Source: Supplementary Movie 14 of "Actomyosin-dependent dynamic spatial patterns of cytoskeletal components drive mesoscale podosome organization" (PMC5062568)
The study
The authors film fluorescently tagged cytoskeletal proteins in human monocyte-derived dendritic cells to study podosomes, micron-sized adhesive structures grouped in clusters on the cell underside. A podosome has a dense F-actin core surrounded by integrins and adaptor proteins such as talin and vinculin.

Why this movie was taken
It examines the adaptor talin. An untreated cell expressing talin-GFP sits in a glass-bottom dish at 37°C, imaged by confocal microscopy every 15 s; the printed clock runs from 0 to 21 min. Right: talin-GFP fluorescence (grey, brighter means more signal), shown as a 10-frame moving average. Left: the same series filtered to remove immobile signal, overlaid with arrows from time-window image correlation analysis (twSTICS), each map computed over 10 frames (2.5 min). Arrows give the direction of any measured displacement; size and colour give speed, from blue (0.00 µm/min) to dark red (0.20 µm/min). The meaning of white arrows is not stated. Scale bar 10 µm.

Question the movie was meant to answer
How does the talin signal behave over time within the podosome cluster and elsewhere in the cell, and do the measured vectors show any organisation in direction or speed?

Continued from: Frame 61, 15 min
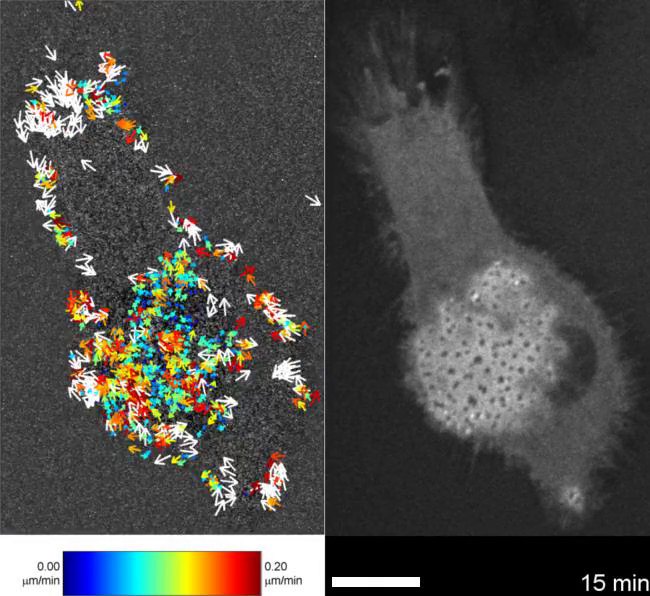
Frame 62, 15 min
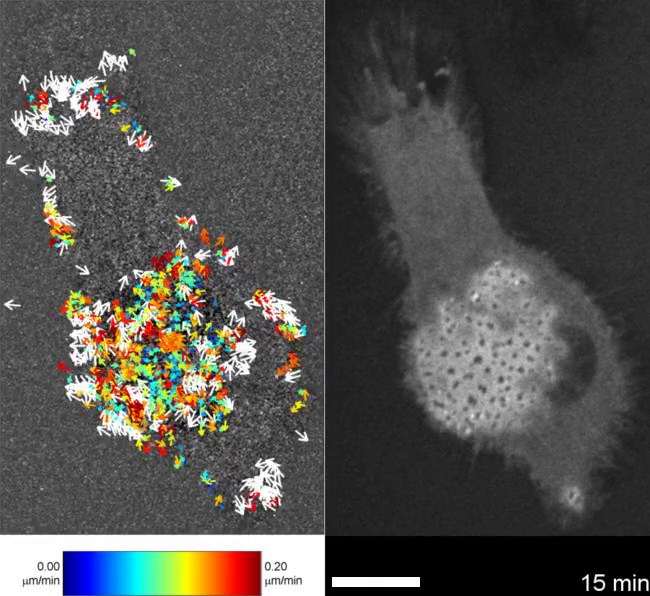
Talin across most of the podosome cluster now registers faster movement, continuing the rise that began on the knob side, yet the adhesion does not relocate. Fast and white vectors spread along both flanks and into the lobe facing the protrusion, while a compact fast patch persists near the centre. Slower talin remains between them. Many vectors lean toward the protrusion and free cell edge, but others, especially at the margins, disagree.

A similar lean appears in the talin at the knob and along the cell edge beyond the dim region. Actomyosin strain within one cluster would not readily align such separate sites, so a small shift of the whole cell or stage probably contributes, with uneven local pull adding the mixed directions. The cores and talin boundary look unchanged. The knob-side bias in my last note was therefore probably the start of this wider rise.

At the protrusion tip, talin vectors become more mixed, again arguing against sustained inward flow.

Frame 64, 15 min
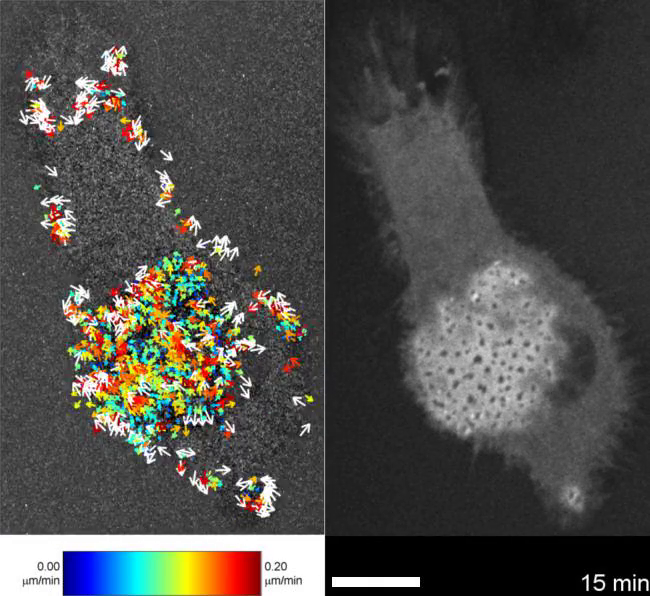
Talin in the podosome cluster begins to slow just after its fastest moment, but the burst has not ended. The white and fast vectors along both flanks thin, and slow-to-intermediate ones return to part of the lobe facing the protrusion and the interior. More than half of the coloured signal still codes above 0.12 µm/min, with fast patches near the centre, in the half away from the protrusion and along the margin opposite the dim region.

The lean toward the protrusion and free cell edge becomes less uniform across the cluster and at the knob. Yet the core pattern and the knob still drift that way together at about 0.04–0.06 µm/min, so the small whole-cell or stage shift continues, while the vectors around it scatter. Local, uncoordinated strain around podosomes, probably from actomyosin, could produce that scatter. So could weak contrast, since the cores are only starting to darken again.

Along the cell edge beyond the dim region, some talin vectors still lean sideways but are fewer. A short row at the knob-side margin points outward, yet the talin boundary there does not visibly advance. At the protrusion tip, vectors split into separate groups without common direction.

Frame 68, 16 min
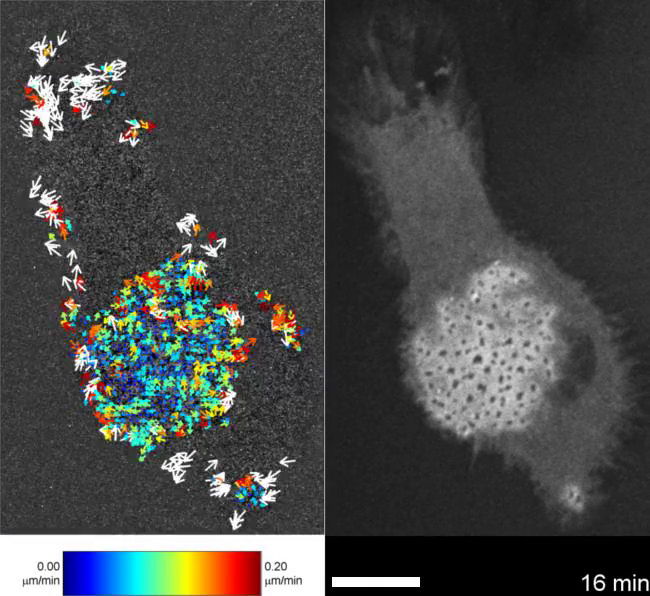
Talin in the podosome cluster slows sharply, from about 0.13 to 0.08 µm/min on average, ending the burst; the interior calms while the rim stays more mobile. This returns it to roughly the level of 8 min rather than to the lower speeds of the first minutes. Intermediate and fast vectors give way step by step to slow ones, first around the centre and then through the half away from the protrusion. Over the same minute the dark cores regain contrast, talin in the cluster brightens, and the shared drift of the cluster and knob weakens. The slowing may therefore reflect easing actomyosin strain around podosomes, but also clearer cores and a fading whole-cell or stage shift.

Fast talin vectors remain in the lobe facing the protrusion and along both flanks, some running along the margin rather than outward. A faster rim over a slower interior also appeared at 10 min, so this pattern may recur, through looser constraint at the edge or the steep talin boundary. The knob's central talin also slows, with faster arrows around it.

At the protrusion tip, talin vectors become denser; many point toward the cell body, others sideways, without visible withdrawal.

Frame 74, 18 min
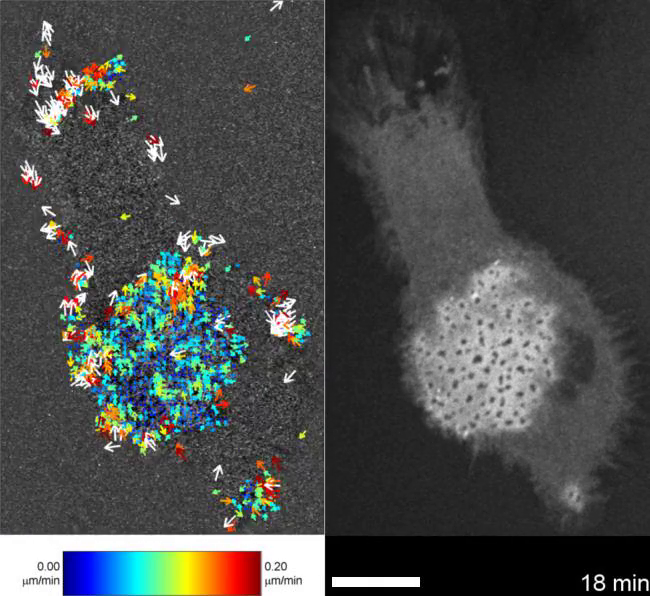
Talin inside the podosome cluster becomes mostly slow and locally mixed, while the faster rim breaks into separate sites. The dark cores keep regaining contrast, most strongly at the centre and on the flank beside the dim region, where talin brightens and its boundary steepens as the vectors quiet step by step. The opposite flank, along the free cell edge, behaves differently: talin there dims, its boundary grows shallower, and fast vectors persist on it and at the knob-side corner. A steep boundary therefore does not explain the faster rim. Podosomes on that flank may be turning over or loosening under uneven actomyosin pull.

In the lobe facing the protrusion, a small fast patch at the outer margin grows into a short strip reaching inward, with many vectors pointing toward the protrusion. The strip slows somewhat by 18 min, and neither the lobe nor its cores advance, which fits a brief local strain rather than talin export.

The knob's central talin stays put while its vectors quicken without agreeing. At the protrusion tip, the talin-poor gap changes little, and vectors beside it slow while neighbouring ones remain fast, again suggesting local membrane reshaping.

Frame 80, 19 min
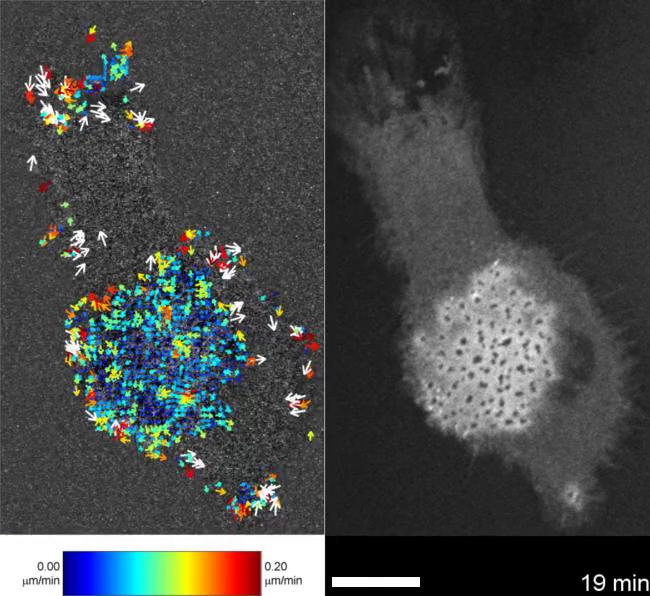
Talin in the podosome cluster slows further as its remaining fast sites fade one after another. The strip in the lobe facing the protrusion goes first, then the patch on the flank opposite the dim region, and last the white group at the knob-side corner. Slow, mixed vectors now fill most of the cluster, with only small fast groups scattered along the rim. A whole-cell or stage shift leaving the window should quiet these sites together, so the staggered decline favours separate, local relaxation, probably of actomyosin pull on talin, helped by clearer cores.

The cluster is also becoming lopsided. Cores deepen at the centre and beside the dim region, while on the flank along the free cell edge the dense talin sheet draws back by about 0.5 µm and leaves a few separate rings in paler surroundings. Talin is probably leaving adhesions there as podosomes disassemble, so the earlier fast movement on that flank may have accompanied remodelling.

Fast talin vectors thin along the cell edge beyond the dim region. At the knob they first quicken, then partly slow, while its central talin stays put. At the protrusion tip, the dense fast group shrinks and slow vectors line the talin-poor gap, so the inward-pointing movement again fades without visible withdrawal.

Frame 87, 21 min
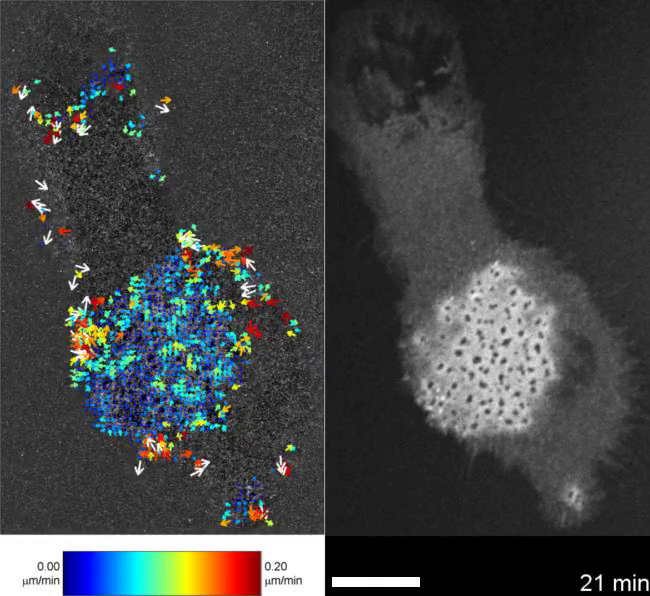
Talin in the podosome cluster ends the movie in its quietest state, with a mean speed just under 0.05 µm/min. Slow, mixed vectors spread through the interior and the lobe facing the protrusion as the cores become the deepest and sharpest of the movie, and talin in the cluster brightens while the shaft dims. Talin may have returned from the cytosol to its adhesions as actomyosin strain eased, though a better focal plane on the cell underside would look similar and would also steady the vectors.

The flank opposite the dim region regains a dense fast group that persists over several maps, so its mobility is recurrent. Directions there conflict, and talin remains paler with a few separate rings, which fits local strain or podosome turnover at a loosened margin better than spreading.

At the protrusion tip, the talin-poor gaps widen further while vectors thin and slow. The membrane is probably thinning or lifting there, without inward talin flow. The knob's vectors slow except at its outer edge, and its talin bar between two dark spots stays put.

Over 21 min, talin shows transient, short-range agreement but no sustained, cluster-wide transport. The cluster itself persists, but little of the starting core pattern remains.

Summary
Talin couples integrins to actin around each podosome core. At 0 min it filled the cluster between roughly 120 dark cores, and its vectors averaged about 0.06 µm/min and were locally mixed. Mean speed stayed below 0.09 µm/min for 5 min, rose to 0.10 near 6 min and 0.12 at 12–13 min, peaked at 0.14 just after 15 min, then fell to just under 0.05 by 21 min. Around 12–13 and 15–16 min, cluster and knob drifted together toward the protrusion at about 0.03–0.05 µm/min, so a small whole-cell or stage shift explains part, about a third, of the speed.

The cluster kept its position but remodelled. Core-poor patches appeared at the base of the protrusion-facing lobe and near the dim region by about 4 min. From 9 min talin thinned beside the lobe, and the dense sheet shrank by about a tenth. Cores faded across the whole cluster until 15 min, then recovered and were deepest at 21 min, except on the flank opposite the dim region. The core pattern matched itself well over 2.5 min but hardly at all over 21 min. Elsewhere, the knob lost its broad talin disc within about 5 min, and the cell edge beyond the dim region drew in by about 1 µm by 13 min. The shaft stayed diffuse and showed almost no vectors.

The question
The movie answers this partly. Talin signal stays concentrated in the podosome cluster, where fast patches are only about 1–2 µm across and neighbouring vectors agree briefly. Overlapping analysis windows may create some of that agreement. No sustained direction or cluster-wide flow appears; 0 and 21 min show this best. Speed is organised loosely: fast patches favour the margins, but they shift and fade, and 12 and 15 min show fast vectors inside too. Elsewhere, vectors cluster at the cell edge, protrusion tip and knob, where membrane movement could produce them.

A vector need not mean travelling molecules. In other work, this kind of analysis also registers signal passing between fixed structures, as when neighbouring podosomes assemble and disassemble in sequence (PMC11987581), and podosome oscillations in dendritic cells are coordinated in waves (PMC10202956). Steady exchange in place would leave no vectors, so slow maps do not prove that molecules are immobile. No myosin inhibitor or actin marker is present here, so actomyosin pull remains an inference.

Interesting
Talin vectors were fastest when the cores were faintest: mean speed and core contrast ran strongly opposite (correlation about −0.8 across overlapping maps). Weaker cores might let talin rearrange more freely, or faint contrast and focus drift might inflate the vectors. The shaft brightened slightly as the cores faded, which fits either talin release or a rising focal plane. I am sure of the relation, not of its cause. Imaging talin with F-actin, focus locked, and adding noise to a sharp series would separate them.

The recurrently mobile flank opposite the dim region lost dense talin and drew back by about 0.5 µm between 18 and 20 min. Podosome loss may loosen talin there, or strain may promote loss. My confidence is low; comparing local speed with core lifetime, with and without myosin inhibition, would help.

The protrusion tip changes from a broad, dim sheet to strands around talin-poor gaps (12–15 min), then to larger gaps with a thin rim (21 min). I am fairly sure of the reshaping, unsure of the mechanism. TIRF or interference reflection microscopy with a membrane marker would show whether the tip detaches.

